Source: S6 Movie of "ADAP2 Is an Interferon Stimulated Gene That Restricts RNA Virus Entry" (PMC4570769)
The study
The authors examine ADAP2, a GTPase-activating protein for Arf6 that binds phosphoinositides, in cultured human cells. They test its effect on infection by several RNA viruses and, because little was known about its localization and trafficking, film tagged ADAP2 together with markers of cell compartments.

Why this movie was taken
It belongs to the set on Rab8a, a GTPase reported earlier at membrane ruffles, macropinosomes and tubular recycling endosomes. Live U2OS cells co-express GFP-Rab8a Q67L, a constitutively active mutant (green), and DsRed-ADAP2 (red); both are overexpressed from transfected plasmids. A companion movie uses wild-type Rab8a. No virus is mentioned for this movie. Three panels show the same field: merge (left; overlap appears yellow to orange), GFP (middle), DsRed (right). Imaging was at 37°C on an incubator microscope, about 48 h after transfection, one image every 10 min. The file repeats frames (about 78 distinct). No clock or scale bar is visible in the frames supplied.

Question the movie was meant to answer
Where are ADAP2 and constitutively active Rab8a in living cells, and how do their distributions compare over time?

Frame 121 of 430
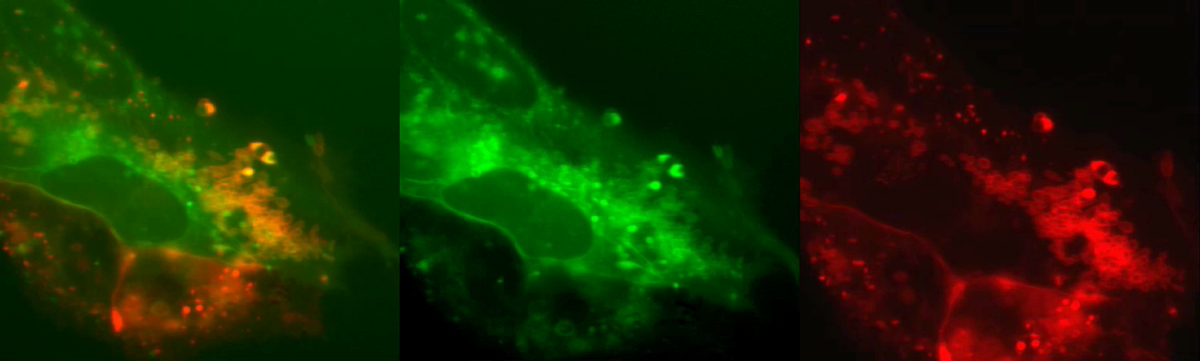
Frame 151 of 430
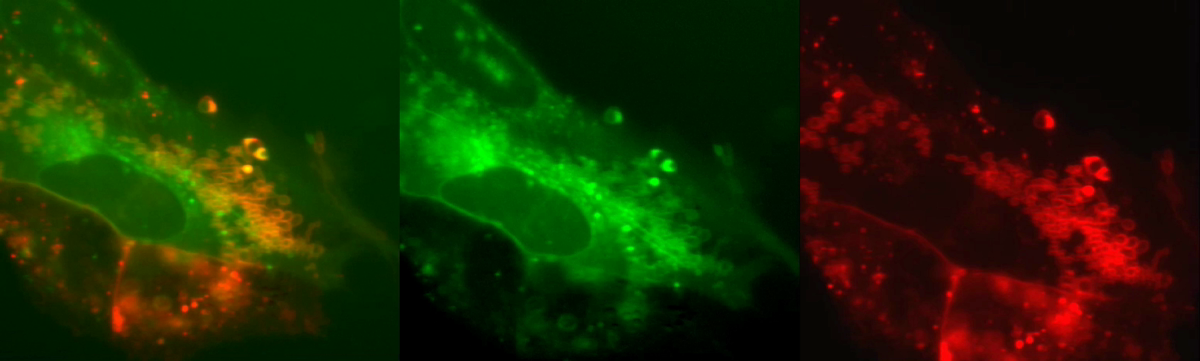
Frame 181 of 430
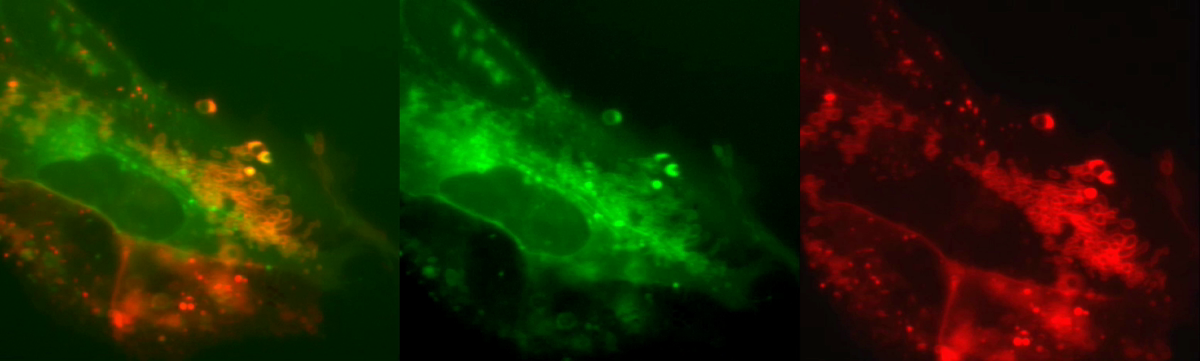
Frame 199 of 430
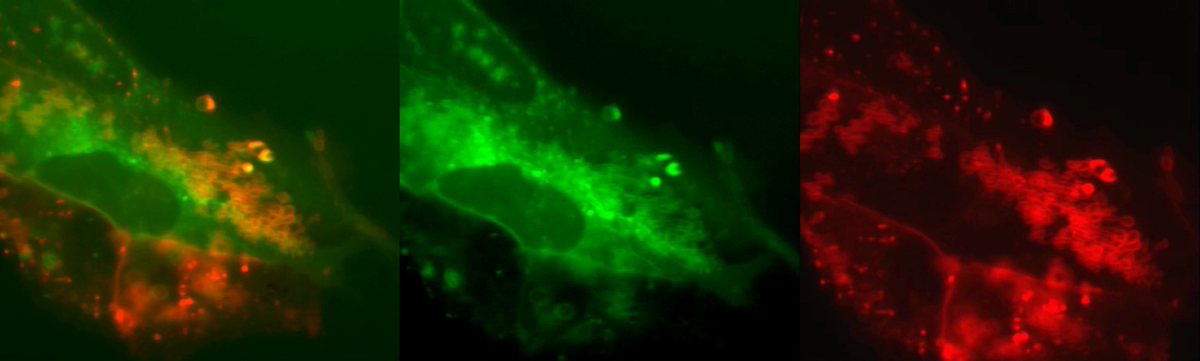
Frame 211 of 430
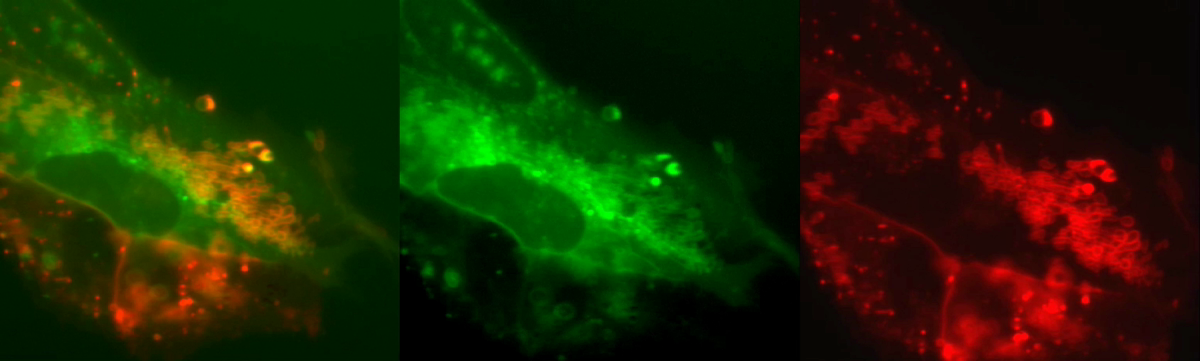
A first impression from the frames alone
Tightly packed ADAP2 vesicles deform and gather for about 100 minutes without visibly coalescing. Seen: from frame 111 the ADAP2 band resolves into many rings of broadly similar size. They press together, flatten into near-parallel loops, partly round up and regroup, yet the crowd never turns into a few large vacuoles and no new ring is clearly seen entering from the margin. Known: macropinosomes usually shrink, fuse or recycle within tens of minutes, and locking Arf6 in its active state is reported to trap cells with grape-like clusters of phosphoinositide-rich vacuoles. Inference: the cell may hold an arrested endosomal or macropinosomal pool whose members adhere but fuse poorly. That would be odd for excess of an Arf6 GAP, which should oppose active Arf6. ADAP2 could be acting as a lipid-binding tether, Rab8a Q67L could be blocking a later step, or the DsRed tag, if a tetrameric form, could crosslink membranes. Balanced fusion and fission between 10-minute images is not excluded.

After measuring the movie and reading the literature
Packed ADAP2 vesicles stay separate for 100 minutes
In one filmed cell overproducing the antiviral protein ADAP2, ring-shaped vesicles crowd together and flatten over 100 minutes without visibly becoming a few big bubbles; similar crowds in the same paper, with other tags and without mutant Rab8a, suggest an ADAP2-overexpression effect the authors already partly describe, and whether the vesicles cannot fuse is untested.

The tests that would decide the mechanism (fast imaging, z-stacks, dextran chase, a monomeric tag) cannot be run on these files. What follows concerns one dense crowd in one cell.

In that cell ADAP2 marks the walls of dozens of small vesicles. The file holds 14 distinct images, so frames 111-430 span ten 10-minute steps. Over them the crowd keeps nearly the same area and brightness, and median lumen diameter stays 3.4-5.4 px. Vesicles flatten: the elongated share rises from about a third to 0.5-0.67. One edge ring, the only one tried, keeps its radius for 80 min. Painted vacuoles of 8-20 px are detected every time, in a favourable test, so replacement of the whole crowd by a few large vacuoles should have been noticed.

Other measurements go against a static reading. Measurable lumens fall from 43 to 24, and upper lumen sizes rise late; by eye the largest are gaps between strands. Rings at the tip smear, two bright caps close together, and the edge ring shrinks or is lost in the last two images. Partial coalescence, and balanced fusion and fission, stay open.

The other movies narrow the cause. Touching rings occur in 4 of 5 opened, but a dense long-lived crowd in only one: S1, with GFP-ADAP2 and no Rab8a construct. S3 shows chains with DsRed-ADAP2 alone, S10 rosettes, S9 LAMP1-positive clusters. A fixed ADAP2-V5 cell shows a honeycomb. So neither DsRed2 nor Rab8a Q67L is needed for crowds, though either may add to the density here: S5, with wild-type Rab8a, is less crowded, and the paper counts more vesicles with Q67L.

The simplest inference is accumulation of ADAP2-induced macropinosome-like vacuoles that touch and are squeezed, with little net coalescence. Tethering and blocked fusion are untested. Arrest by active Arf6 fits badly, since ADAP2 opposes it and the GAP-dead mutant makes no vesicles.

The paper already reports clusters of large actin-coated vacuoles in 5-10% of cells and stationary vesicles; Fig 4C enlarges only the bright caps of this movie. Rab8/exocyst-linked macropinosome clustering and retained vesicles with active Arf6 are known. What remains new is small: live persistence without visible net coalescence, in two cells. I rate it a modest extension of a described overexpression phenotype.

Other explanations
1. DsRed crosslinking. Plasmid pDsRed2-C1; DsRed2 is tetrameric (established knowledge). Against: crowds with GFP-ADAP2 and ADAP2-V5. Necessary: about 5%; contributor in this cell: about 25%, untested.
2. Rab8a Q67L blocks a later step. For: more ADAP2 vesicles with Q67L than WT (Fig 4D); S5 is less crowded (one field each). Against: S1, S3 and V5 need no Rab8a construct. Necessary: about 5%; contributor: about 40%, untested.
3. Balanced fusion and fission, or ring replacement, between images. For: 10-min sampling; only one ring followed. Against: that ring persists 80 min. About 35%, not excluded.
4. Passive crowding in a narrow cell part, with flattening by squeezing and no tether. For: loops become parallel as the crowd shifts. Against: touching chains in spread S3 cells. About 40% as the cause of flattening.
5. Partial coalescence hidden by overlap. For: lumen count 43 to 24, smeared tip, closing caps. Against: stable median and area. About 25% for part of the crowd.
6. Arf6-GTP-like arrest. Against: ADAP2 is an Arf6 GAP and GAP-dead R53Q makes no vesicles; the paper infers Arf6 is held GDP-bound. About 5-10%.
7. Focus or display artefact. Against: steady sharpness and intensity. About 5% for the main effect; plausible for the tip in images 12-14.
8. A late, LAMP1-positive stable compartment: S9 clusters carry LAMP1 at the start. About 30%, compatible with the best explanation; LAMP1 not imaged here.

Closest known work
Nearest: PMC4570769 (opened; source). Same: clusters of touching vacuoles and restricted vesicles under ADAP2 overexpression. Left as new: only the live persistence and flattening of a crowd without visible net coalescence, in one cell here plus one in S1.
PMC7485983 (opened): Shigella-associated macropinosomes cluster round the bacterial vacuole through exocyst recruited by Rab8/Rab11; same link of Rab8 to macropinosome clustering; differs in being infection-driven and without ADAP2.
PMC12746712 (opened): Arf6 Q67L causes formation and retention of large EEA1-positive vesicles; differs in using active Arf6, the opposite of a GAP, and in EEA1 (ADAP2 vesicles lack it).
PMC12347555 (opened): ADAP2 overexpression in cardiomyocytes; my keyword search returned no passage on vesicle clusters.
Abstract only: PMC12143387 (tethering lock traps autophagosome-lysosome clusters), PMC3118192 (macropinosome-derived vacuoles in methuosis).
Brown 2001 on Arf6 Q67L was not read directly: lead only.

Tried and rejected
Counting every ring: overlap makes it unreliable, so enclosed lumens were used, and these still mix lumens with gaps. Automatic outline of the edge ring failed because it merged with neighbours; replaced by a radial rim fit from hand-set starting points, the only ring tried. First S1 threshold found 1-4 lumens or none and crashed; a lower one gave 4-14. Early reading of the largest 'holes' as coalescence was dropped because by eye they are gaps between strands. Linking all rings was not attempted. All 5 movie openings are used: S2, S4, S7, S8, S11 and S12 remain unopened, so the GAP-deleted and R53Q mutants were seen only in Fig 6B.

